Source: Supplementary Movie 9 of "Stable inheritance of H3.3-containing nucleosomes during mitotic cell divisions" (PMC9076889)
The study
The authors label histones H3.1 or H3.3 already present in mouse embryonic stem cells, follow them in living cells through the cell cycle, and test which histone chaperones and replication proteins influence what happens to them.

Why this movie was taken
It shows cells lacking Daxx, a chaperone known to deposit newly made H3.3; companion movies show wild-type and Hira-knockout cells. H3.3 carries a SNAP tag at its endogenous H3f3b gene. Cells were given the fluorescent SNAP substrate TMR (red) for 30 min, then washed, so red marks H3.3 present at labelling ("parental") and not H3.3 made later. There is one panel and one channel. Each frame is a maximum projection of a z-series (3 µm steps, 21 µm deep) from a spinning-disk microscope. Imaging began at least 4 h after labelling, with images every 20 min for 16 h; this file has 36 frames, with no printed clock, so its exact time span is not stated. Scale bar 10 µm.

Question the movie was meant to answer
In cells without Daxx, what happens to the amount and distribution of previously labelled H3.3 over the cell cycle?

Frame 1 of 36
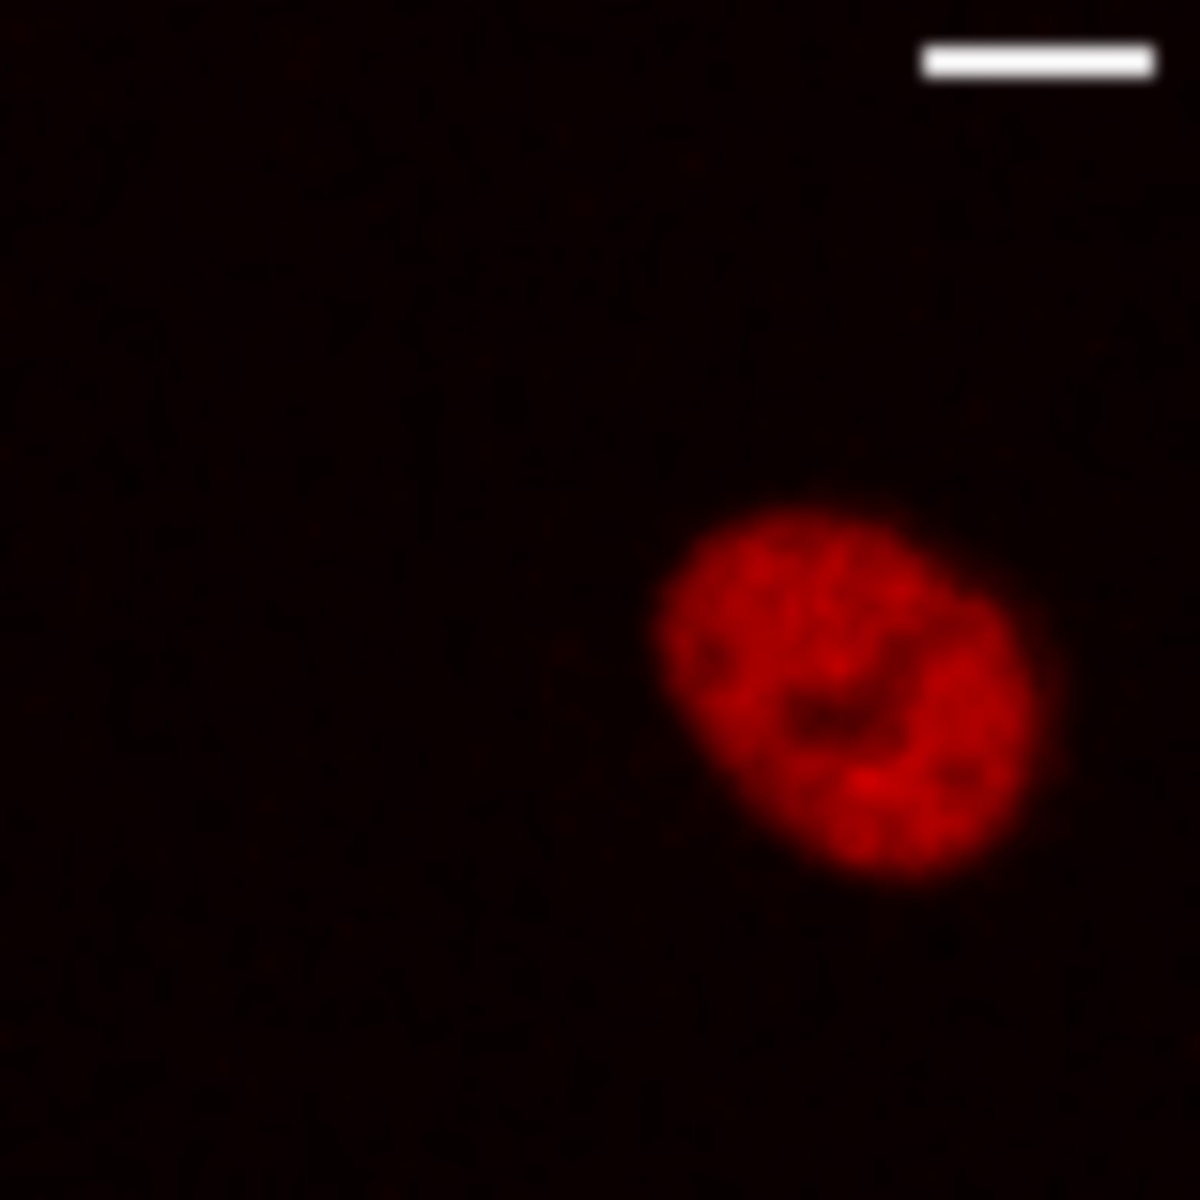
The nucleus of a mouse embryonic stem cell lacking Daxx is in interphase, its chromatin still marked by H3.3 molecules that were present when the TMR pulse was given. H3.3 is wrapped with DNA into nucleosomes. Unlike replication-coupled H3.1, it can be deposited throughout the cell cycle, with HIRA known from other work to act mainly in euchromatin and Daxx, with ATRX, at heterochromatic repeats such as telomeres and pericentromeres [PMC4410944]. HIRA remains here. Because H3.3 made after the pulse is dark, a fall in total signal would report old histone being evicted, degraded or shared between daughters, with bleaching as a competing cause. A fall in signal per area could also mean only that the nucleus grows and spreads the same histones. Any rearrangement would report recycling or chromatin movement.

Parental H3.3 fills an oval nucleus roughly 19 µm long in a fine, uneven texture, with almost no signal outside it. Free histone could also be held in the nucleus, but this texture and the chase of at least 4 h suggest that most of the tagged pool is in nucleosomes. The large central gap and smaller dim pockets are probably nucleoli, where chromatin is sparse. No condensed chromosomes are visible, which rules out mitosis, but H3.3 alone cannot distinguish G1, S and G2. The size would suit a cell well into interphase, though stem cell nuclei vary and flatten.

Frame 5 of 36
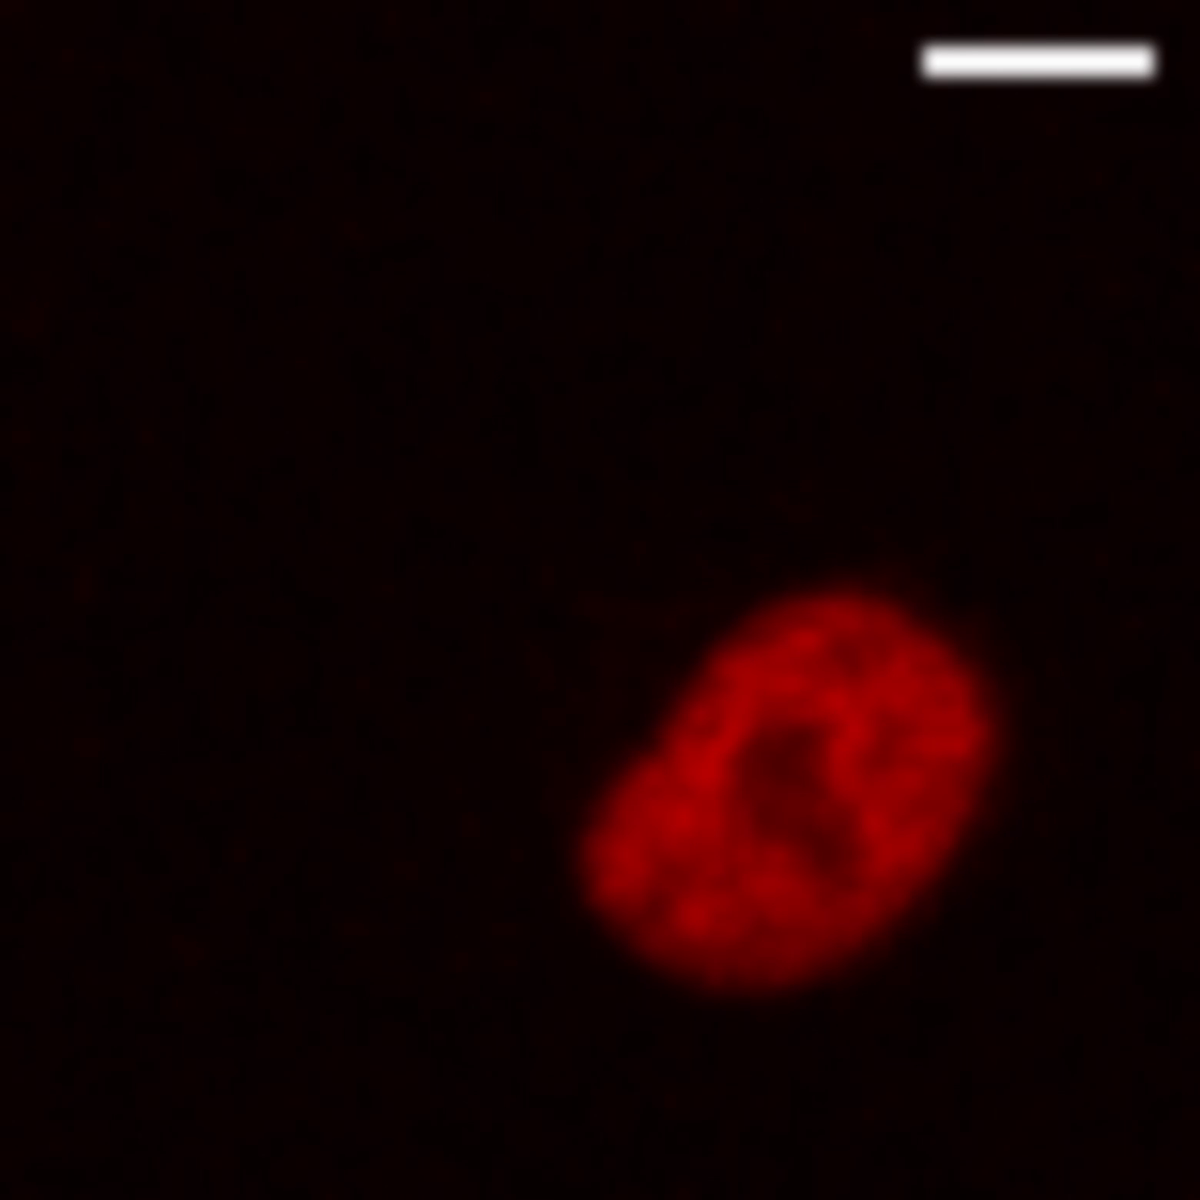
The nucleus stays in interphase while it turns and bends, and parental H3.3 turns with it as part of one connected chromatin mass. Over these four intervals, about 80 min at the stated 20 min spacing, its long axis swings by roughly 90°. The central gap and a smaller dim pocket turn in the same direction, which favours true rotation over a mere change of outline and supports their being lasting compartments such as nucleoli.

One flank buckles inward midway, then mostly relaxes, leaving a shallow dent. Stem cell nuclei are known to be soft, with little lamin A/C; motors pulling on the envelope, a pressing neighbour or movement of the whole cell could each be responsible, but none is visible here. The even H3.3 texture and lack of condensed chromosomes argue against the notch being division.

Parental H3.3 looks at most slightly dimmer, too little to separate histone loss from bleaching, flattening or focus, so most of the old pool is apparently retained without Daxx so far.

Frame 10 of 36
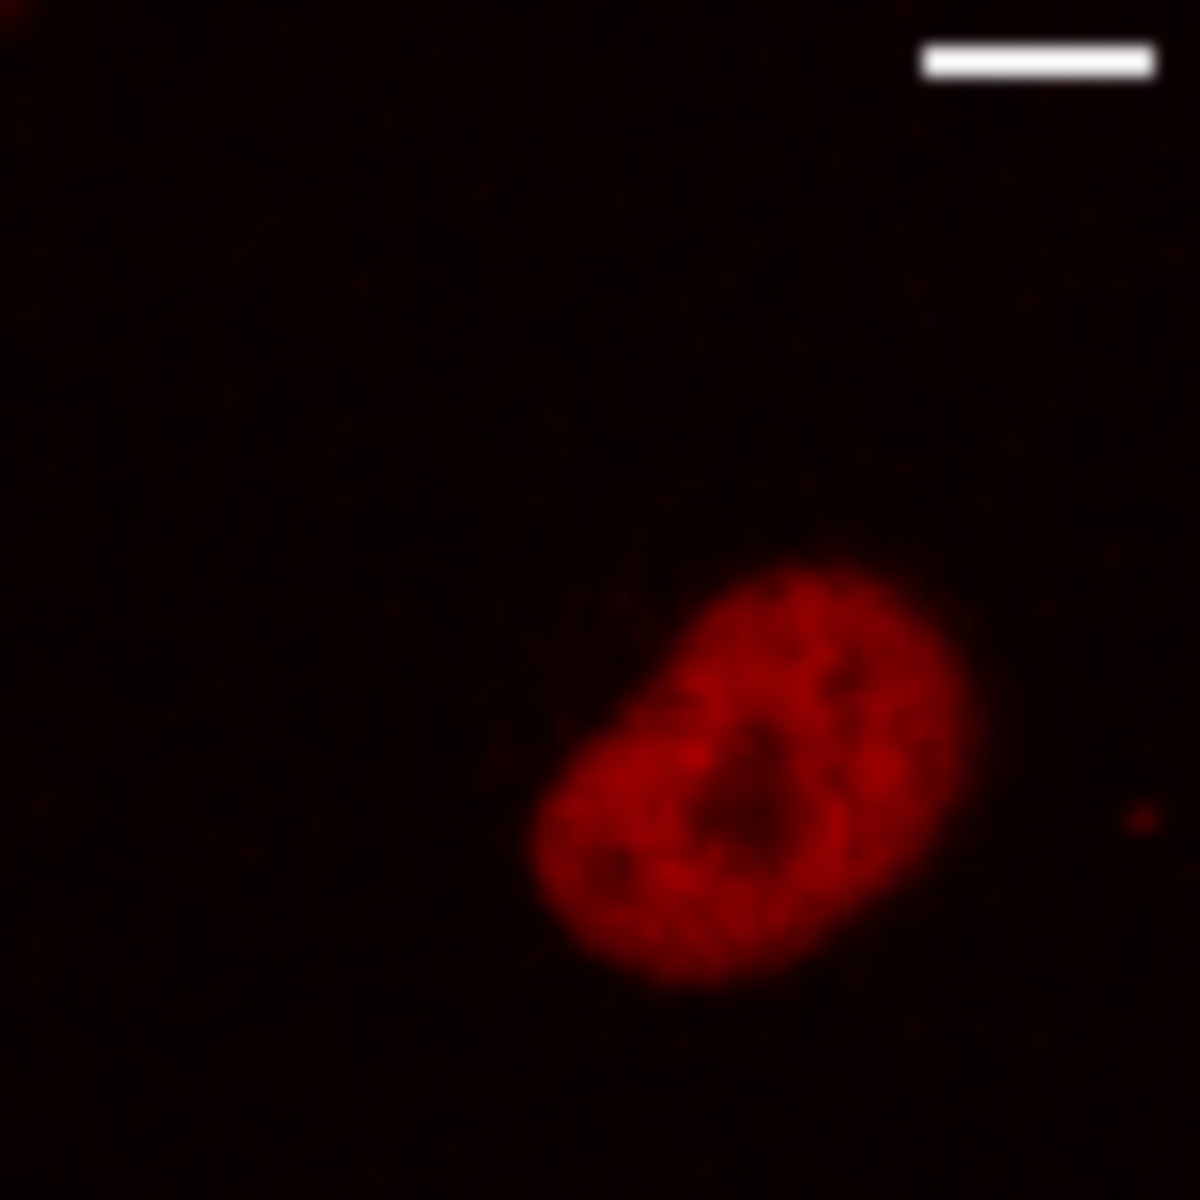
The nucleus remains in interphase and keeps most of its parental H3.3 without Daxx while outside or cytoskeletal forces probably go on bending it. The earlier turning has given way to modest rocking. About 60 to 80 min into this roughly 100 min interval the waist is pinched from both flanks, giving two unequal lobes, and it has partly rounded out again by the end. H3.3 chromatin stays continuous and finely textured across the waist, with no condensed chromosomes, so this is reversible deformation of a soft nucleus rather than division.

The central gap narrows to a slit that crosses the waist during the pinch, then becomes compact, while a small dim pocket persists in the smaller lobe. Nucleoli behave like viscous droplets in other work, so squeezing could explain this, as could tilting.

The nucleus grows or flattens to a projected area about 8% larger, and H3.3 dims by about 10% per area. The signal summed over the nucleus falls by only about 2%, so the same histones spreading more thinly explains nearly all of the dimming and leaves little room for bleaching or eviction. No sudden loss or local enrichment marks S phase, and the cell-cycle stage stays unknown.

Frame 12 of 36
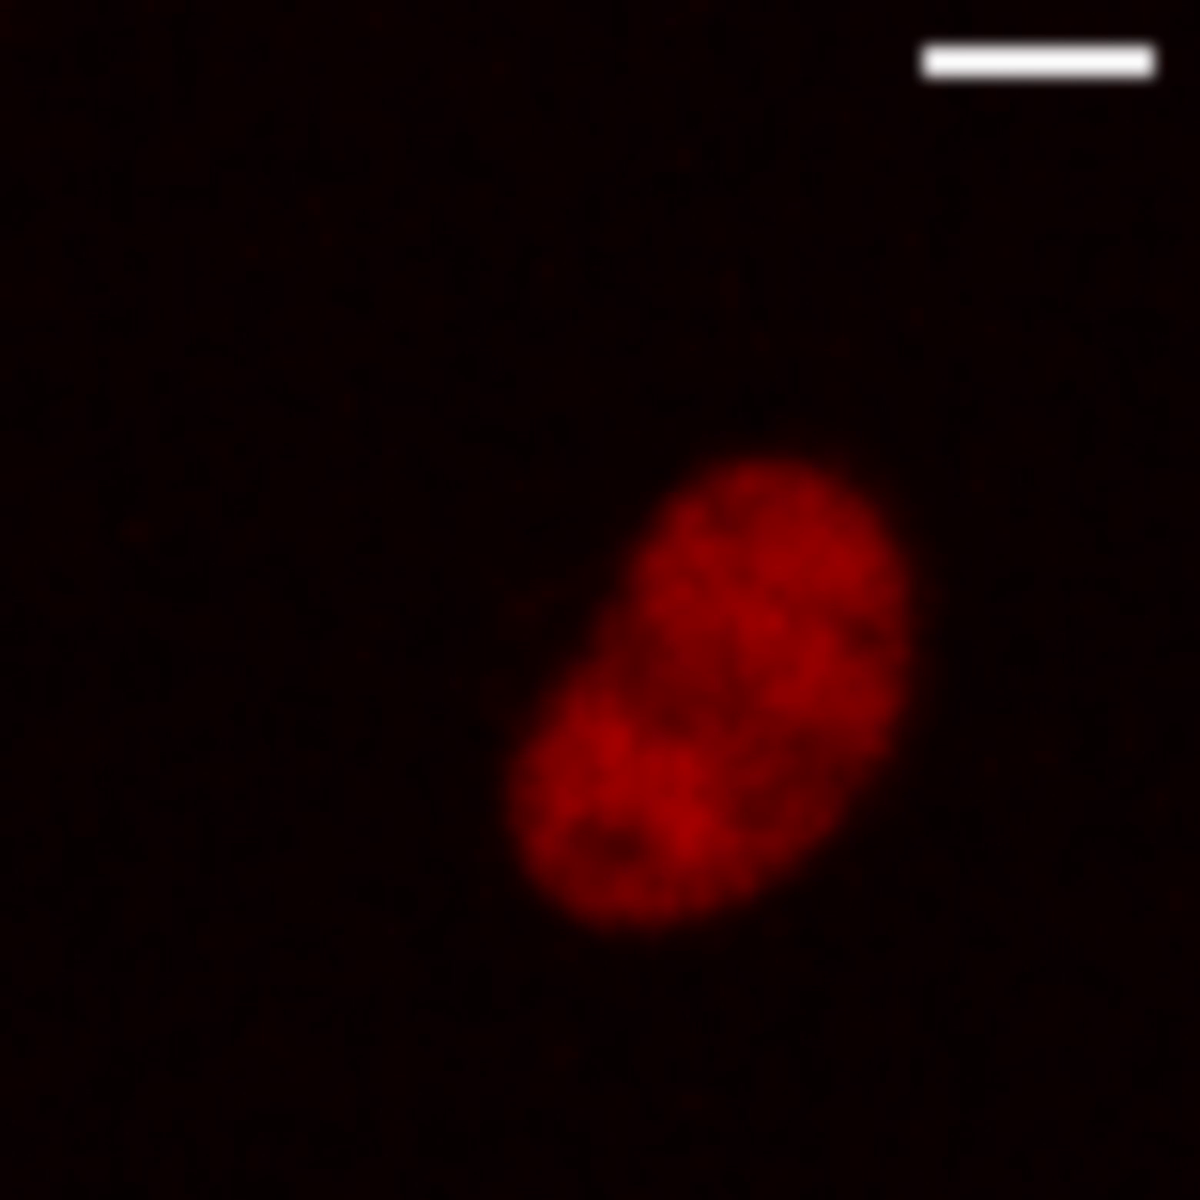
The nucleus is still in interphase and rolls or deforms in three dimensions while keeping its parental H3.3. Over about 40 min its long axis swings by about 15°, opposite to the first large turn, and one flank stays indented. The central gap remains clear for the first 20 min, though smaller, then gives way by the end to a faint, broad dim band across the waist. Because each image keeps the brightest signal through depth, chromatin that moves above or below a nucleolus would hide it, so tilting or folding is the likeliest explanation.

Nucleolar disassembly before mitosis could also close the gap, but the small dim pocket in the lesser lobe persists and H3.3 chromatin has not condensed into threads, so this is at most a possibility to watch.

Parental H3.3 is now slightly more concentrated in the two lobes than at the waist, probably because chromatin is thicker there. Overall brightness barely changes, giving no sign of abrupt loss of old histone without Daxx.

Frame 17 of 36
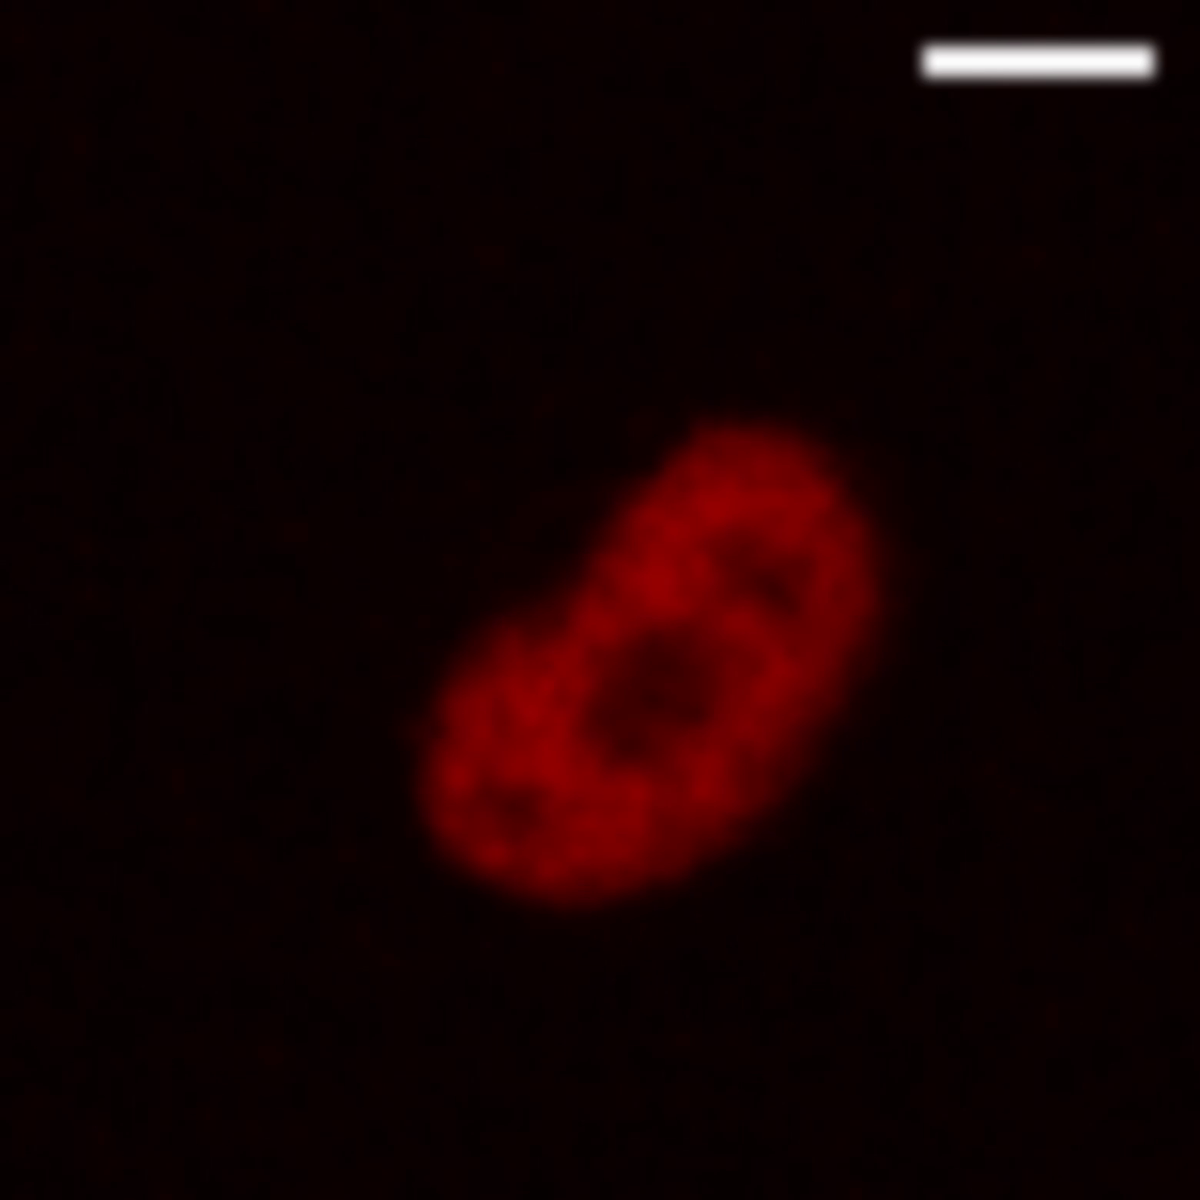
The nucleus remains in interphase, and its nucleoli are probably intact. The central gap in H3.3 chromatin reopens within 20 to 40 min and is compact and rounded by the end of this roughly 100 min interval. Its return argues against the pre-mitotic nucleolar disassembly considered earlier and favours chromatin having temporarily covered it. A smaller pocket is now clear in the formerly larger lobe, which has become slightly the narrower, while the one in the lesser lobe persists. A gap survives this projection only where little chromatin lies above or below it, so the nucleus has probably rolled back or flattened.

The same flank stays indented, shallowing and then deepening to a bean shape before partly relaxing. Repeated bending at one site suggests a persistent local force or weak point, though its source is unlabelled.

Parental H3.3 stays spread through both lobes. It dims by about 9% per area as the projected nucleus enlarges by about 8%, and the summed signal falls by only about 2%. Spreading in a growing or flattening nucleus therefore explains most of the change, and without Daxx nearly all the old H3.3 seen at the start of the interval is still present.

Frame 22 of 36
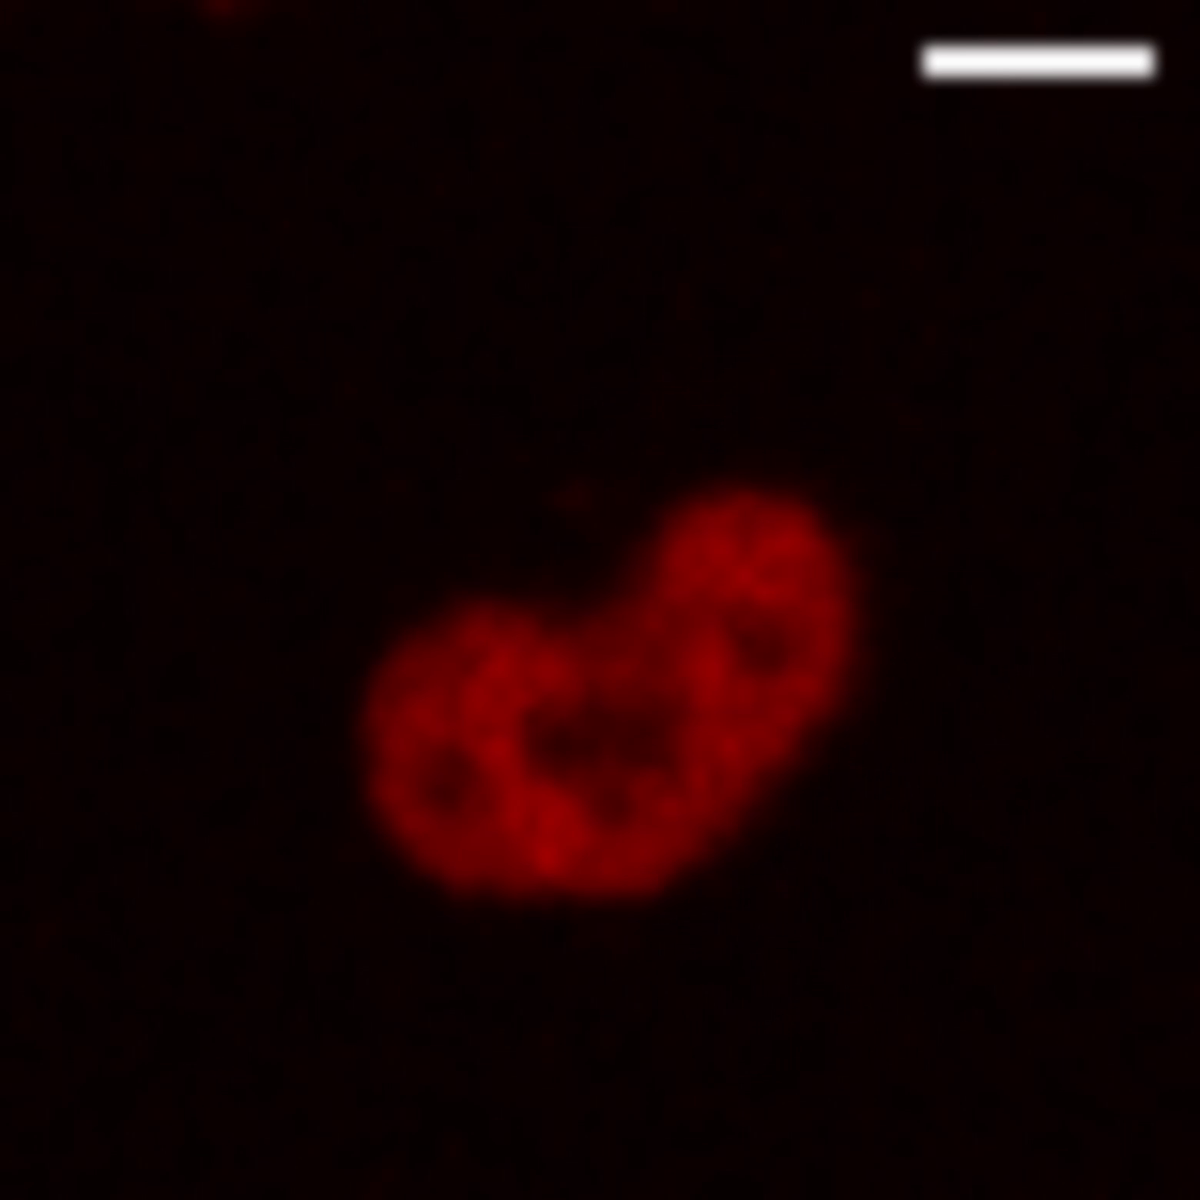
The nucleus is still in interphase, but a force on one flank now folds it more deeply. For the first 60 min or so it mainly rocks, with a shallow dent. During the last 40 min the dent becomes a broad notch while the opposite flank stays convex, giving a kidney shape. The notch has shifted toward the formerly larger lobe, now the narrower one, which weakens my earlier idea of a fixed weak point in the envelope. A moving cytoskeletal or neighbour force is likelier; in other cells, a centrosome with its microtubules can occupy such a notch, but neither is labelled here.

The central nucleolar gap widens and becomes irregular beneath the notch, probably through squeezing, tilting or contact between neighbouring nucleoli. Small pockets persist in both lobes, and the chromatin does not condense.

Parental H3.3 keeps nearly the same brightness, slightly dimmer only at the notch, where chromatin is probably thinner. Without Daxx, old H3.3 still shows no rapid loss or regional depletion.

